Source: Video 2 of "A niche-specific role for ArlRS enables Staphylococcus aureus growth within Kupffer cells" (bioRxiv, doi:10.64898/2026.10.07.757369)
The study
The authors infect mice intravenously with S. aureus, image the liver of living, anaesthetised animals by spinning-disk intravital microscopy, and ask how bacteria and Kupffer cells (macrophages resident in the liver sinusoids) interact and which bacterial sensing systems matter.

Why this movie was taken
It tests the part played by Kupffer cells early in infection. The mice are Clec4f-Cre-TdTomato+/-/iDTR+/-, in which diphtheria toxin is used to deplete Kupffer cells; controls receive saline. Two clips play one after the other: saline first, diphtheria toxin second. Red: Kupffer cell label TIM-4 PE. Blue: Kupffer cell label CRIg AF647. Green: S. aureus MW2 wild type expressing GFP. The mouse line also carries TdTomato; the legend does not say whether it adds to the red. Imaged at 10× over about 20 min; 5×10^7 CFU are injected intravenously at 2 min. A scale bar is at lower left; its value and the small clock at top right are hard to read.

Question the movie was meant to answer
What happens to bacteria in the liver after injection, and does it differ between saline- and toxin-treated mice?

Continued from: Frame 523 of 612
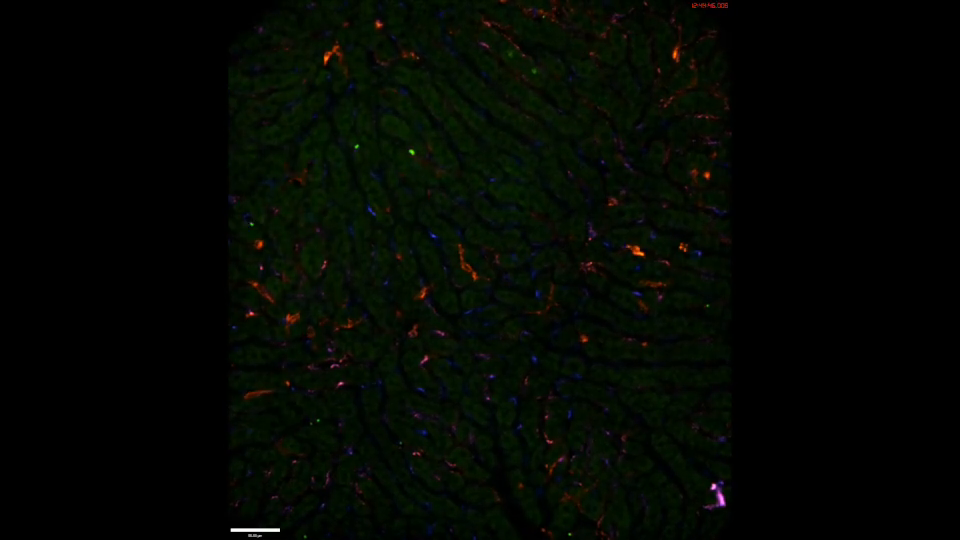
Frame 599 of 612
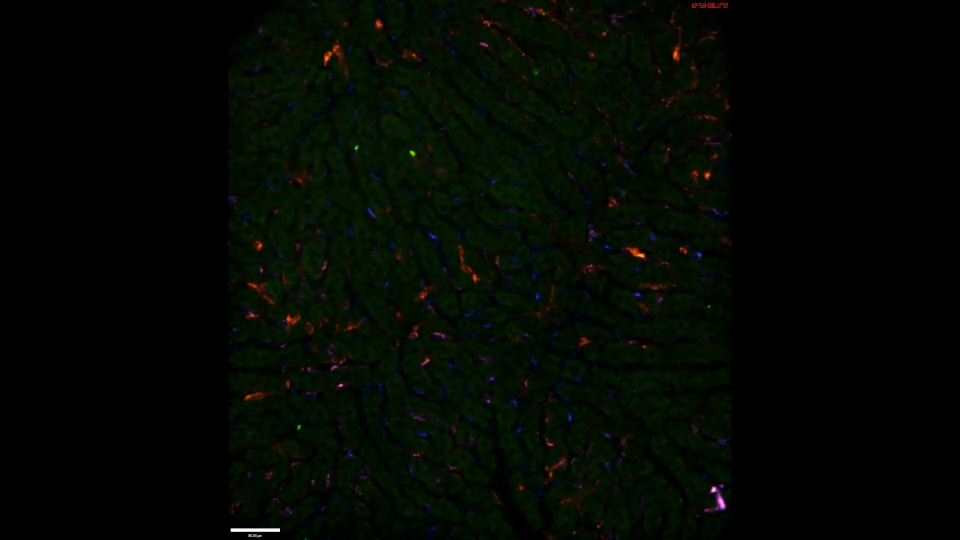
In the toxin-treated liver, two bacteria that had been parked side by side come together and then move off as one, while most others held longest stay stuck and GFP-bright. In a Kupffer-poor region the brighter of the pair edges toward the fainter one, they meet about 5 min into this 13.3 min interval, and the joined spot then travels on in the same direction. In all, the brighter one covers roughly a hepatocyte's width, far more than the tissue drift. *S. aureus* has no flagella, and free flow would carry it off within seconds. A crawling unlabelled leukocyte, perhaps a neutrophil or monocyte, that carries one bacterium and collects the other explains this best; slow slipping along endothelium into a neighbour is the alternative.

The bright off-cell pair elsewhere keeps its sites and signal, taking the brighter one to about 22 min of arrest. These are probably not in a strongly acidified phagosome, though GFP alone cannot show that they are viable. Neither spot clearly enlarges.

One off-cell spot disappears early and a fainter one dims. Passing bacteria become rare in the second half, so late clearance is proceeding even without most Kupffer cells, or bacteria have settled elsewhere. The large double-labelled cell still shows no clear catch.

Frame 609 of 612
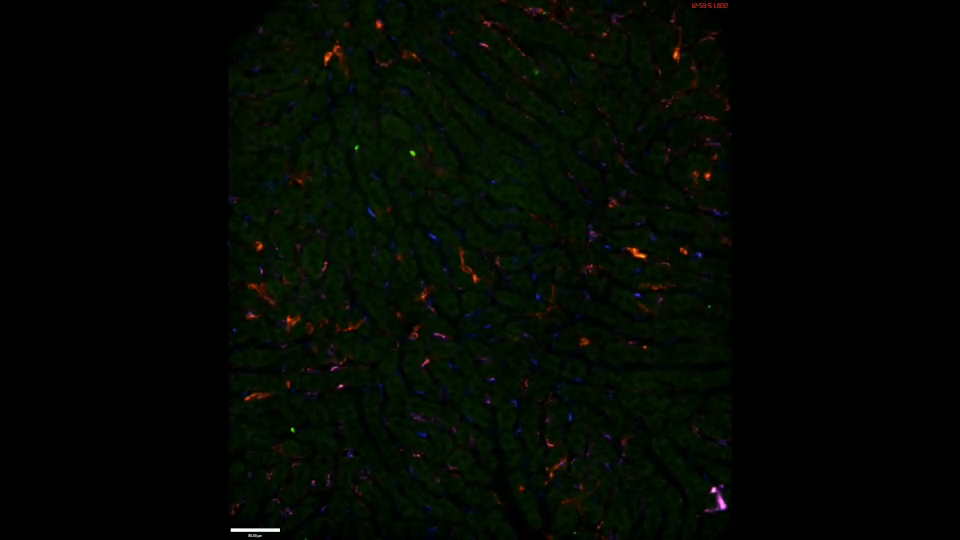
The joined GFP spot in the toxin-treated liver, probably two bacteria in one crawling cell, moves on while the other held *S. aureus* stay put. Over 1.75 min by the clock it covers somewhat under half a hepatocyte's width, about twice its average pace over the preceding 5 min, then slows in the last two images, as the surrounding label fragments hardly move. Uneven but directed movement at this pace suits a crawling unlabelled leukocyte, though slipping and re-sticking on endothelium would look similar. Its GFP stays bright, so travel has not brought obvious quenching.

The bright off-cell pair keeps its sites and signal, taking the brighter one to about 24 min of arrest without clear enlargement. No new captures are evident, and the large double-labelled cell still shows no catch.

Near the clip's end, the two mice differ most clearly in how many bacteria are held and where: dozens of sites, nearly all on Kupffer cells, after saline, but only a handful, nearly all off label, after depletion. That fits lost Kupffer cell capture, but one field per mouse cannot measure whole-body clearance or show where uncaught bacteria went.

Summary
Kupffer cells sit in the liver sinusoids and take bacteria from passing blood. In the saline mouse, GFP-bright *S. aureus* appeared at 13:26:56, about a dozen spots within one imaging step. Most first off-cell spots were gone 21 s later, while anchored Kupffer cells, without migrating, stopped others at their edges and arm tips. Over 28 min about 43 sites gained GFP abruptly and held it for at least 3.5 min, 38 of them on labelled cells and most within the first 13 min. Many came to overlap rising TIM-4 and CRIg signal, which fits engulfment, though this is unproven at 10×. A minority then faded; most kept a compact GFP-channel spot to the end.

In the toxin mouse most large double-labelled cells were missing, leaving small label fragments and one large cell. Bacteria appeared by 12:32:34. Only about nine sites held GFP in the same way over the same time, nearly all off label; the brightest lasted about 24 min. Two neighbouring bacteria joined and moved off together. Neither clip showed clear outgrowth.

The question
Largely answered for this pair of fields: with Kupffer cells present, many bacteria arrest and nearly all do so on them (frames 203 to 365); after depletion, lasting arrests fall about fivefold and lie mostly off label (frames 447 to 609). Earlier work likewise found that Kupffer cell depletion markedly reduces hepatic trapping of *S. aureus* (PMC13722319). Brief GFP spots away from label also thinned out within about 5 min after saline but kept appearing for almost 20 min after toxin, which suggests slower clearance from blood. GFP fading does not separate the mice securely: 17 of the 23 clearest arrivals on saline Kupffer cells kept at least half their GFP-channel gain, though label bleed-through inflates that figure. There is one field in one plane per mouse, display settings may differ, and toxin can act beyond Kupffer cell loss. The movie does not measure killing, blood counts or spread to other organs.

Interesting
1. Most bacteria taken up by label-bearing Kupffer cells keep GFP-channel signal for many minutes while TIM-4 and CRIg signal rises around them. Live bacteria in young or incompletely acidified phagosomes could explain it; some *S. aureus* are known to survive in acidified compartments (PMC13722319). Confident of the label rise, less sure how much remaining signal is GFP, because the labels bleed through and saturate. Test with a pH-stable fluorophore beside GFP, unlabelled or spectrally distant Kupffer cell markers, z-stacks and viable counts.

2. After depletion, two parked bacteria come together and then travel as one spot, still bright and uneven in pace. A crawling neutrophil or monocyte that collects both could carry live bacteria; slipping along endothelium is the alternative. Confident of the joining and movement, unsure of the carrier. Test with Ly6G, CCR2-reporter and endothelial labels, and leukocyte depletion.

3. After toxin, TIM-4 and CRIg signals persist in small, often separate, anchored pieces, and one such piece held a bacterium for about 7 min. They could be Kupffer cell remnants, survivors, or antigen or antibody held by endothelium; TdTomato may add to the TIM-4 channel. Fairly sure of the pattern, unsure of its source. Test with isotype controls, mice without injected antibody, and Clec4f, CD31 and death-marker staining, then ask how often these pieces bind bacteria.

